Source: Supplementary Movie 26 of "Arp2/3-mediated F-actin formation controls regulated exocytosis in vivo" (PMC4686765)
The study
The authors image Drosophila third-instar larval salivary glands, dissected and cultured ex vivo while they secrete. The secretory cells hold large granules (3-8 µm across in normal glands) of mucin cargo, which fuse with the apical plasma membrane facing the gland lumen. The authors use fluorescent reporters, drugs and RNAi to ask what the actin cytoskeleton does in this process.

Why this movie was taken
It is part of the RNAi tests of actin regulators. WASp, a nucleation-promoting factor that can activate the branched-actin nucleator Arp2/3, is knocked down by in vivo RNAi in a gland expressing Lifeact-Ruby (red), which reports F-actin. Cargo and membrane are not labelled in the channel shown. Single panel, apparently a cropped view; Supplementary Movie 27 is the full imaging frame. The printed clock runs from 00:00:00 to 00:08:20, read as h:min:s (about 8 min). Scale bar 5 µm.

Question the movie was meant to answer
When WASp is knocked down, where and when is F-actin seen during secretion, and how is it distributed?

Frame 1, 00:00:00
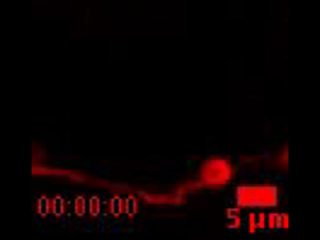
The salivary gland cell is exporting glue mucin into the gland lumen, and in this cell WASp, an activator of the branched-actin nucleator Arp2/3, has been knocked down. Large granules dock at the apical membrane, fuse and open a pore. In normal glands, the fused granule's membrane then acquires an F-actin coat, and actomyosin contraction helps squeeze out the viscous cargo. The movie asks whether a cell short of WASp still builds actin on fused granules, and whether that actin is spread evenly and disappears on time.

At the start, Lifeact-Ruby shows a thin, continuous band, the apical cortex, so the knockdown has not abolished cortical F-actin. One rounded body about 4 µm across adjoins this band and is much brighter, with a slightly dimmer centre. It is probably a fused granule that has already contracted: in the full-field view of this gland (Supplementary Movie 27) the same site carries a larger, fainter actin ring about two minutes earlier, which tightens and brightens into this compact body. Some coat assembly and contraction therefore survive reduced WASp. The granule lies on the cytoplasmic side of the cortex, with the lumen opposite. That cytoplasm is otherwise nearly dark; any unfused granules there carry no detectable actin, but with cargo and membrane unlabelled, neither they nor fusion itself can be seen directly.

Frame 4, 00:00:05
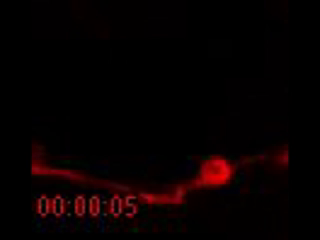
The actin-coated body holds its size and place at the apical cortex over these 5 s, so there is no visible squeeze or collapse. Contraction on fused granules in normal glands plays out over tens of seconds or longer, so a 5 s pause says little about whether WASp loss impairs it.

Lifeact-Ruby now outlines the body more clearly as a shell around a dimmer core. This supports the earlier reading of F-actin on the membrane of a fused, contracted granule rather than a solid actin clump; the core could hold leftover cargo or infolded membrane, which are unlabelled. The shell looks thicker on the side facing the cortex and lumen, and thinner on one cytoplasmic flank. That could be uneven actin assembly, but with a single time step, a small focus shift through a sphere would look much the same. A faint line of cortex also continues beyond the granule, placing it at the apical surface. No new granule has acquired actin.

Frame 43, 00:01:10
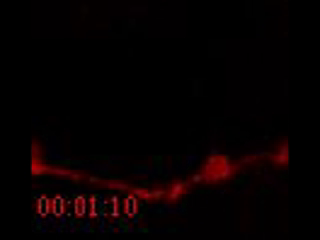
The granule is losing F-actin while its outline stays much the same. Over about 65 s its Lifeact-Ruby signal falls steadily, mostly in the first 40 s or so, while the body stays roughly 3.5-4 µm across and attached to the apical cortex. More distant cortex keeps most of its signal, so bleaching alone is unlikely; the granule's actin is probably depolymerising faster than it is being replaced. Because this granule seems to have contracted before filming began, losing its coat without further shrinkage fits the end of a normal cycle rather than a failed squeeze. In the study's unperturbed gland (Supplementary Movie 3), an evenly coated granule contracts to a compact body over about two minutes, and that remnant then fades. WASp loss may therefore have spared most of the cycle on this granule, though one granule cannot establish that.

The side facing the cortex stayed brighter for roughly 30 s, favouring genuinely uneven actin over a brief focus shift. By 00:01:10 the signal is nearly uniform and the dim core is no longer distinct, through either shell thinning or slow focus drift toward the granule's cap. No new granule gains actin.

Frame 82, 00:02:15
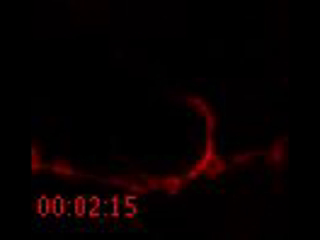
The cell is now building F-actin around what is probably a second, much larger granule that has fused with the apical membrane. By 00:01:40 a faint Lifeact-Ruby arc rises from beside the first granule into the supposed cytoplasm. It appears along most of its length at once and brightens steadily in place, favouring recruitment to an existing membrane over a growing protrusion. The arc reaches about 9 µm from the cortex, suggesting a granule beyond the normal 3-8 µm range, through swelling or granule-granule fusion. Only one flank and the adjoining cortex are strongly labelled; the far side stays dark, so the coat is incomplete so far, as reduced WASp-Arp2/3 activity might produce. A lateral membrane drifting into focus remains possible.

The first granule now shrinks to roughly 3 µm and dims, so some contraction or membrane retrieval probably does occur. Its dim core returns, so the earlier uniform signal probably reflected focus rather than shell thinning.

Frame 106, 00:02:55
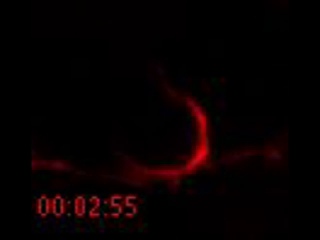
The cell is strengthening actin on the large granule, but still on one side only. Lifeact-Ruby brightens steadily along the flank and spreads along the base over about 40 s, making one smooth curve brightest at the turn between them. This continuity, with a faint new edge rising from the opposite end of the base, favours a granule membrane over the lateral membrane suggested earlier. Most of the far side remains dark, so the knockdown leaves assembly active but patchy, probably through residual WASp or another nucleation pathway, such as the formin Diaphanous, which makes linear actin on fused granules in normal glands (PMC10501449).

The base now lies slightly inward of the cortex, joined by a short, faint stub that could be the pore neck. The flank has moved inward by almost a micrometre, about twice as far as the nearest cortical landmark. Contraction may be starting, though a focus shift could contribute. The cortex beyond the base's far end dims as the coat brightens, through redistribution of actin or a change of focus. A faint, outward-bending extension at the flank's tip suggests the membrane is not a simple sphere.

The first granule's remnant fades into the cortex by about 00:02:45, consistent with completed membrane retrieval or simply lost actin.

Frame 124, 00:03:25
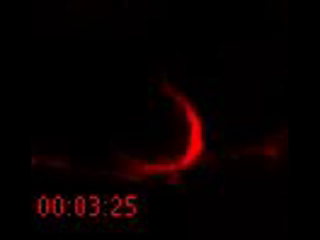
The cell keeps adding F-actin to the same side of the presumed large granule instead of closing the coat. Over 30 s Lifeact-Ruby brightens and the flank band thickens, its peak broadening from the turn at the base up to mid-flank, so net assembly continues on membrane that already carries actin. Signal also strengthens along the faint extension at the tip, whose outward kink smooths into a continuous curve, perhaps as tension builds in the coat. The opposite side stays nearly dark, making the asymmetry persistent rather than a brief delay; reduced WASp may limit where filaments are nucleated, although that membrane could lie out of focus. In the study's unperturbed gland, by contrast, a granule gains actin around nearly its whole outline within some tens of seconds.

The flank moves inward by almost another micrometre while the nearest cortical landmark moves only about a third as far, so drift explains a minority of it. The flank's curve also tightens slightly, as a shrinking outline should, so contraction is now the likelier reading. The possible pore-neck stub remains faintly visible. Cortex beside the faint end of the base dims, through actin loss or focus change.

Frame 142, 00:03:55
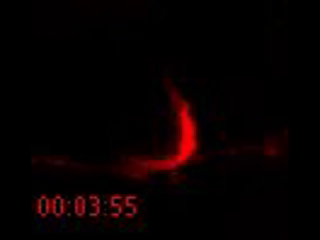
The large granule's actin-rich side keeps moving toward the granule's interior, so the cell is probably contracting this compartment from one side. Over 30 s the Lifeact-Ruby flank moves inward by about a micrometre, while the cortical landmark on that side shifts by only about a tenth of that. The pace, roughly 2 µm per minute, is the same as in the preceding half minute. Steady movement against a nearly fixed landmark fits drift poorly, although a focus change could still alter the outline. The flank stays bowed outward but is slightly flatter than before. An evenly contracting sphere should become more tightly curved, so tension may be concentrating in a one-sided coat, probably from actomyosin, with myosin unlabelled here.

The flank stays bright and thick, so the cell is maintaining this actin rather than clearing it. F-actin signal also broadens where the base's far end meets the cortex, but the opposite wall remains nearly dark. The coat is still incomplete, consistent with patchy nucleation when WASp is reduced, and cargo expulsion cannot be judged.

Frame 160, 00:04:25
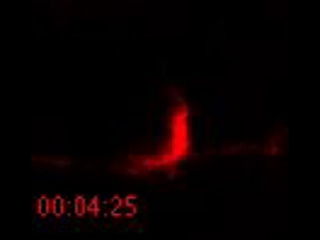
The actin-rich flank keeps closing in on the granule's interior, so the cell is probably still contracting this compartment from one side. Over 30 s the flank moves inward by nearly another micrometre, while cortical landmarks do not follow. Whole-field drift is therefore unlikely, and the case for local force is stronger. The flank now changes from a bowed arc into a straight wall with a sharper turn into the base, as expected if a stiff, tense band is moving as a unit instead of an even coat shrinking around the cargo.

The flank also shortens from its tip: the faint extension largely disappears around 00:04:10, through actin loss, being drawn into the band or leaving focus. The band itself stays thick and bright, so the cell has not begun general coat disassembly. Some nucleation pathway probably sustains dense actin here despite WASp knockdown, yet the opposite wall remains nearly dark. Whether this lopsided pull expels mucin remains unknown without a cargo label.

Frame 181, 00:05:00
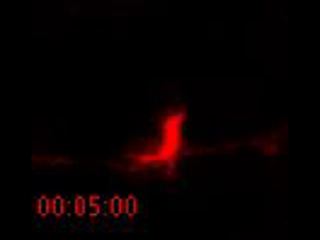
The cell is still drawing the large compartment's actin-rich side inward, and this side keeps shortening toward the apical surface. Over 35 s the Lifeact-Ruby flank moves inward by about half its own thickness, while the cortex on either side moves much less. The dense band also loses about a fifth of its height from the tip, yet stays thick and bright. Shortening without general dimming suggests contraction packing the filaments together, probably by myosin, although loss of actin at the tip or a focus change could also shorten it.

The base becomes a sharper, brighter bar but keeps almost all of its length, its free end moving along with the flank. The two arms are therefore travelling together, and the compartment is not clearly narrowing. A faint stub persists beneath the turn, toward the lumen, and moves with the flank, which fits a pore neck or cortical attachment. Faint cortex now reaches the flank's outer side. The opposite wall remains nearly dark, so the coat is still incomplete, and mucin release remains unseen.

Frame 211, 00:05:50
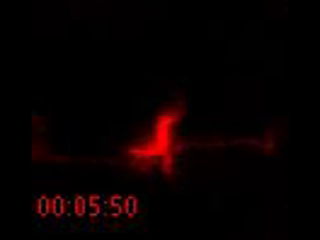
The actin-rich structure keeps moving as one piece, and the cell is adding F-actin to its connection with the apical surface. Over 50 s the flank shifts sideways by about half its thickness, and the base moves with it and lifts slightly toward the cytoplasm, while the cortical landmark moves about a fifth as far. The base keeps its length, so the compartment does not narrow here either. A stiff, cross-linked band being dragged by tension fits well.

By about 00:05:25 the stub below the turn brightens into a distinct leg, and Lifeact-Ruby also gathers beneath the base, leaving a darker gap between them. These could be the walls of a pore neck, or folded apical membrane. The flank narrows slightly but stays bright, so bulk disassembly has not begun, and the opposite wall remains dark. Farther along the cortex, a faint edge rises into the cytoplasm. It is probably the wall of another weakly coated granule, because the full-field view shows a rounded, faintly labelled body at that site from about this time.

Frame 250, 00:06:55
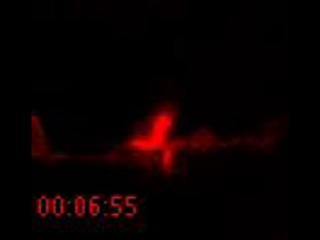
The cell is now assembling F-actin on what is probably a new granule, while the older actin-rich structure persists. On the cytoplasmic side of the cortex, beyond the flank's outer side, a faint Lifeact-Ruby swelling appears by about 00:06:10. By 00:06:30 it is a rounded body, roughly the size of the first granule, and it then changes little. It brightens in place, which fits actin recruited to a newly fused granule. Its signal stays weak and fairly even with no clear dark core, so this may be sparse assembly under WASp knockdown or only the granule's cap in focus.

The large structure remains bright more than five minutes after its arc appeared, so its actin is not being cleared promptly. Its base thickens and lifts toward the cytoplasm, and the flank tilts, as if the two arms were folding together. The leg below persists while actin beneath the base fades, so my two-walled pore neck now looks less likely than a single fold of apical membrane.

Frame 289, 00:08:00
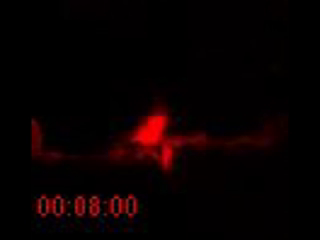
The cell is folding the large granule's one-sided actin coat into a compact mass. Over about 65 s the angle between flank and base fills in and the base's free end draws toward the flank, turning two arms into a dense wedge, with no closed shell. This is gradual, mostly after 00:07:25, and the Lifeact-Ruby signal stays very bright, so the granule membrane has probably crumpled under actomyosin tension with its actin packed rather than cleared. Crumpling by itself is not a defect: in normal glands it is the usual way these granules empty, their membrane folding under actomyosin instead of merging into the apical surface (PMC10501449). What stands out here is that the coat never surrounded the granule and has lasted more than six minutes. Whether cargo left or stayed trapped cannot be seen. The leg toward the lumen persists, so the mass still seems tethered to the apical membrane, and patchy actin gathers in the cortex beneath.

The newer rounded body flattens, most visibly between 00:07:15 and 00:07:25, into a thicker stretch of cortex. That could be a granule collapsing into the apical surface, but distant cortex and a neighbouring edge change outline in the same 10 s, so a focus shift is at least as likely. My identification of it as a newly fused granule remains unproven.

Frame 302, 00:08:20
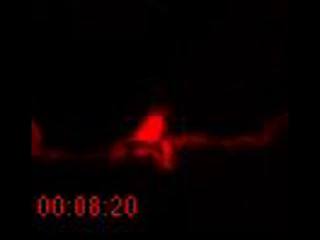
The cell keeps the large granule's actin compacted to the end of the movie, with no sign of rapid disassembly. Over 20 s the wedge narrows slightly but its Lifeact-Ruby signal stays very bright, so compaction is slowing or nearly finished.

The main change is at the presumed apical membrane beneath it. From about 00:08:10 the actin patch there brightens, and the leg broadens and joins it through a short slanting band, leaving a thin dark gap below the wedge. This probably reflects actin gathering on folded membrane around the attachment site. It makes the two-walled neck I had downgraded somewhat more plausible again, though a focus change could also reveal it.

Overall, this WASp-knockdown cell still assembles F-actin on presumed fused granules. The small one behaves much like a normal granule, but on the large one the coat is lopsided, never visibly closes, and lasts over six minutes before ending as a crumpled mass. That suggests WASp helps distribute the coat evenly, especially on large membranes, and the study's Arp3 knockdown (Supplementary Movie 20) shows a similarly incomplete coat, though residual WASp may remain and mucin release is unseen.

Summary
Salivary gland cells export mucin by fusing large granules with the apical membrane. In normal glands an F-actin coat forms around the fused granule, myosin follows, and the granule crumples and empties in about two minutes (PMC10501449). Here WASp, an Arp2/3 activator, is knocked down, yet the cell keeps a Lifeact-Ruby-labelled apical cortex and still builds actin on presumed fused granules. A body about 4 µm across carries a nearly complete shell at 00:00:00; the full-field view shows that it had contracted from a larger ring in the two minutes before. It dims by 00:01:10, shrinks to roughly 3 µm by 00:02:15 and fades into the cortex by about 00:02:45. From 00:01:40 an actin arc appears on what is probably a much larger granule, reaching about 9 µm from the cortex. The arc thickens along one flank and the base until about 00:03:55, while the opposite side stays nearly dark. From 00:02:15 to 00:05:50 the flank moves steadily inward at roughly 1.5-2 µm per minute, straightening between 00:03:55 and 00:04:25 and then shortening, and it folds with the base into a dense wedge by 00:08:00. The wedge remains bright and apparently tethered to the apical surface at 00:08:20. Actomyosin tension probably drives this, but myosin is unlabelled.

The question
The movie answers this partly. With WASp knocked down, F-actin lies along the apical cortex throughout and on presumed fused granules at that surface; the remaining cytoplasm is nearly dark. Distribution differs between granules: the small one has an almost complete shell (00:00:00), whereas the large one is coated on one flank and the base (00:02:15, 00:03:55) and never visibly closes. Its actin becomes an angular band (00:05:50) and then a compact mass (00:08:20). It lasts over six minutes here and is still present minutes later in the full field, whereas a granule in the unperturbed gland (Supplementary Movie 3) gains a nearly complete coat within tens of seconds, contracts over about two minutes and then fades. Timing relative to fusion and success of secretion cannot be judged without membrane and cargo labels. One optical plane, two main granules and unknown residual WASp prevent firm attribution to the knockdown, although a similar incomplete coat appears in the study's Arp3 knockdown (Supplementary Movie 20).

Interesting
The two granules in one cell behave differently: the smaller goes through an almost normal cycle of shell, contraction and actin loss, while the larger keeps a lopsided coat. In current models Diaphanous lays down the first, linear actin and WASp-Arp2/3 adds branches afterwards (PMC10038153), so formin-built actin may be what survives here, and limited branching may fail to cover large membranes. Granules do swell and fuse together beyond 10 µm, keeping their cargo, in the study's cargo-labelled WASp knockdown (Supplementary Movie 24), so large size may itself be a consequence of the knockdown. The difference is fairly clear, its cause speculative. Coat coverage could be measured against granule size in volume imaging, with a membrane marker and graded knockdown.

The one-sided actin moves, straightens and folds while staying bright. Crumpling is also how normal granules empty, so the abnormal features are the uneven coverage and the long persistence. Confidence is fairly good for the deformation, since nearby cortex moved much less than the flank, and low for myosin as the cause. Labelled myosin, ROCK inhibition and laser cuts through the band would test this.

A leg persists beneath the mass, with new actin gathering around it after 00:08:10. It could be a pore neck still open to the lumen, or folded apical membrane. Confidence is low, because focus changes could reveal it. Labelled cargo, an apical membrane marker and dye added to the lumen would distinguish these.

